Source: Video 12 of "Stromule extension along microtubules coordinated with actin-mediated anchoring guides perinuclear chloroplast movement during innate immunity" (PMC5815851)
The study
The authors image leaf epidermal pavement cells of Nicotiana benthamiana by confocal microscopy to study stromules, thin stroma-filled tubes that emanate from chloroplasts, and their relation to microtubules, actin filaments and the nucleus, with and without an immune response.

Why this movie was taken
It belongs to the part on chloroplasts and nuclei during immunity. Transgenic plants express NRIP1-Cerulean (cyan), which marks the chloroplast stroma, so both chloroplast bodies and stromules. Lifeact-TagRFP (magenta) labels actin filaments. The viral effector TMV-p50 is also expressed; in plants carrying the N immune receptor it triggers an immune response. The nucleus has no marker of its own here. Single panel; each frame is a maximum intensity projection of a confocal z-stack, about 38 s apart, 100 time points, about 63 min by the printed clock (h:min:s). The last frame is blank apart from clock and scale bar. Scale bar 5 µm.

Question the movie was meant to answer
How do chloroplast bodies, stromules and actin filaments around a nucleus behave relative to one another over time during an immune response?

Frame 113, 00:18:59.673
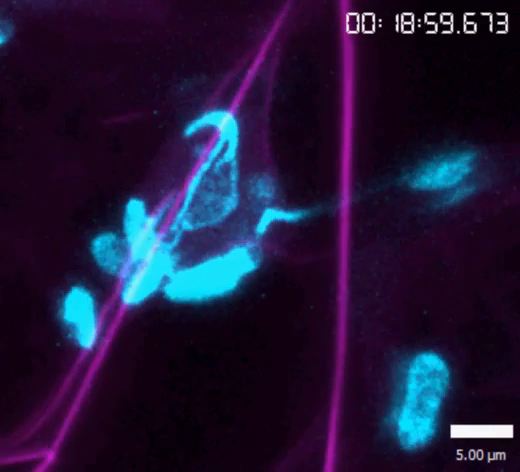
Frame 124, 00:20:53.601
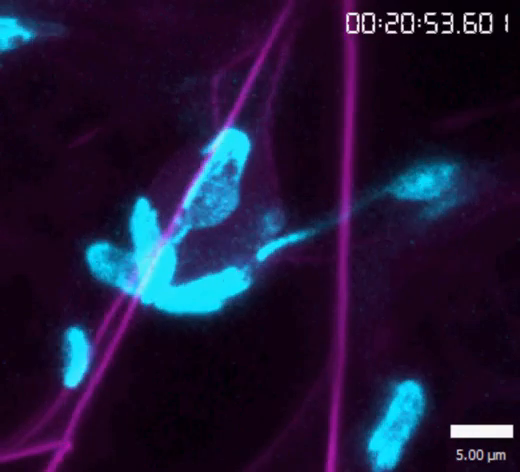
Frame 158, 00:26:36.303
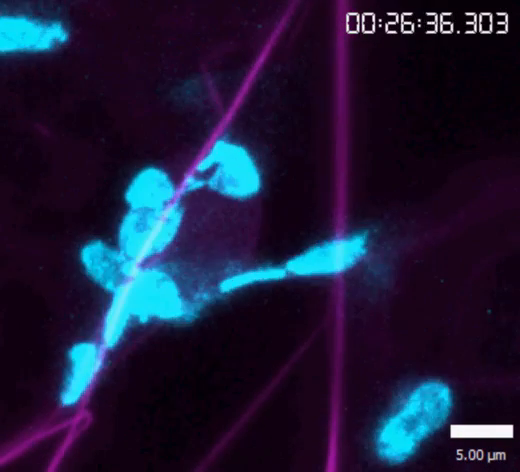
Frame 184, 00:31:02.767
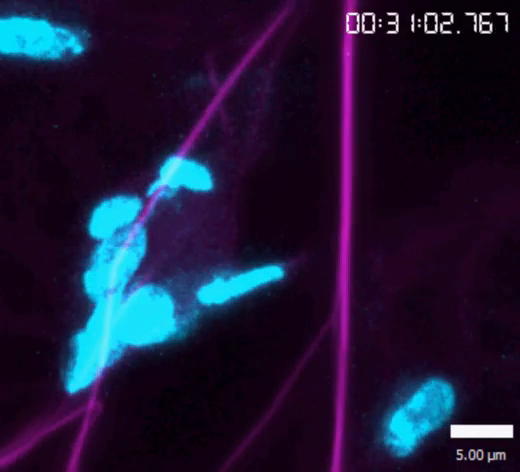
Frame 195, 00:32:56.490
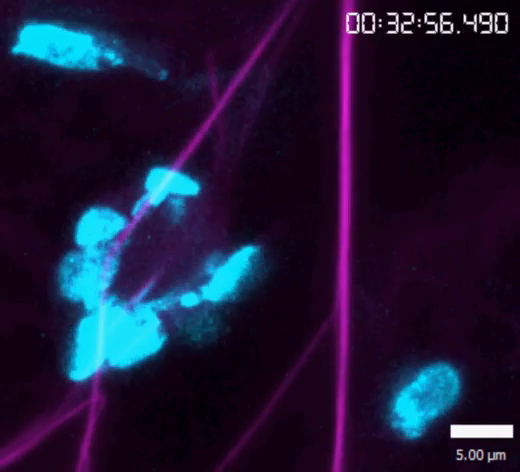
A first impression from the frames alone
The chloroplast may advance by pouring stroma into a widening stromule, not only by being reeled in. Seen: from about 19:37 to 25:20 the faint, thin, kinked link becomes a straight, thick, saturated rod, flared at its nuclear end at 23:26. At 25:20 narrow constrictions set it off from the body. By 28:30–31:02 tube and body form one slender rod that lies where the tube was. Inference: the tube does not only shorten but also gains calibre and signal, so the plastid may relocate by stroma (and perhaps thylakoids) flowing towards a held tip, with the rear emptying last. A simple tow rope would be expected to shorten without filling. Alternatively, the tube may have tilted or risen into focus, or may simply thicken because a fixed envelope area is shortening.

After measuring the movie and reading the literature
Tether thickens; stroma flow not shown
In one chloroplast moving to a nucleus, the thin tether becomes bright and thick, but the chloroplast gets brighter too, so the movie does not show its contents pouring into the tether; a change of depth plus shortening is more likely, though not proven.

The deciding tests cannot be run here. Whether stroma flows into the tether needs unclipped z-summed signal and chlorophyll, and the file is a clipped maximum projection. All that follows concerns one plastid in one movie.

What is seen: a chloroplast lying away from a probable nucleus is joined to its edge by a faint stromule and moves in after about 19 min. The link's middle rises from a peak of about 30-40 at frame 117 to above 200 at 132-135. A dark constriction marks it off from the body in all six time points from 147 to 165. Tube and body end as one slender rod.

What is not seen is the body emptying. With the junction held at a fixed distance from the body, the tube doubles between frames 128 and 132 while the body stays level under three junction rules; the body then brightens. An earlier split had suggested a body loss at 124-135, but it depended on the junction and I withdraw it. The body does fall 10-12% from 124 to 128, without a tube gain. The bright zone grows from the nuclear end outward. Another plastid does not brighten.

I think plastid and tether move toward the imaged depth while the tether shortens. Two measurements go against this. Body edge sharpness relative to brightness does not change, so a focus gain is not shown. Shortening from 15.6 to 9.4 µm also explains at most a 2.8-fold rise in cross-section, whereas peak signal rises about six-fold. Depth change must then carry the rest, or some stroma really enters. A projection of a thick body need not dim when volume leaves, so inflow stays possible (0.18).

Later swelling is easier. From 150 to 165 the front segment shortens threefold and doubles in width, near the fixed-volume prediction (12.6 px expected, 14.7 measured), although the volume proxy ends 35% high. The rod broadens again by 203, as a lens-shaped plastid turning from edge-on would; that is inferred. The constriction has no extra actin signal, unlike the actin-linked thinning in Figure 6.

None of four other movies shows a filling tether with an emptying body, but only two allow a comparison.

The paper shows this plastid in Figure 9A as retraction pulling the body in; Figure 9 supplement 1 and Figure 10 add no time course of it. Retraction, beaks, dilations and beading are known. What remains is an undiscussed thickening of one tether, cause untested.

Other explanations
1. Real stroma inflow from the body, 0.18. For: peak rise exceeds what shortening predicts; tube widens; L x W² ends 35% up; body falls 10-12% at 124-128. Against: that body fall comes without tube gain, the tube's doubling at 128-132 comes without body loss, the body then brightens, and filling starts at the nuclear end. Not excluded, because of projection and clipping.
2. The bright front segment is partly a separate piece or pinched bead, e.g. from the perinuclear plastid, 0.12. For: a bright stub sits at the nucleus before bright continuity; gap up to 16 px (1.3 µm) at 162. Against: faint link throughout; continuous tube at 132-143; residual signal in the gap.
3. Other, 0.10. Actin pinching for the gap itself: no red rise there (R 23-45 at the gap, as beside the tube), though a faint filament could be missed. Motion between z-slices could also make a gap; six successive time points argue against chance.

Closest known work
Nearest: PMC5815851 (opened, source): same event, described as retraction. What is left as new is only the description that the tether becomes brighter and thicker, without a shown cause.
PMC5995270 (opened, passages): retracting stromules with dilations and slight beading; same shapes, not at a nucleus.
PMC7209948 (opened, passages): stromule retraction brings bodies to the nucleus; no calibre measurement.
PMC4719081 (opened, passages): tubules of varying thickness retract to beaked plastids; fluorescent protein flows within a continuous plastid compartment, so flow as such is known.
PMC10726010 (opened, passages): ER contacts and stromule extension/retraction; no filling of a held tip found.
PMC11094753 (seen in search only).

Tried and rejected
Straightened profiles; body masks that merge with the nuclear cluster at 132-147; automatic junction, failed at 143, 169 and later and gave a body loss at 124-135 that fixed junctions do not reproduce; normalised sharpness, which came out against a simple focus gain; global gain change, rejected by the second plastid; large drift, not supported, bundle wanders within about 9 px; actin at the gap, not found. Not possible: z-sum, chlorophyll, envelope, depth.

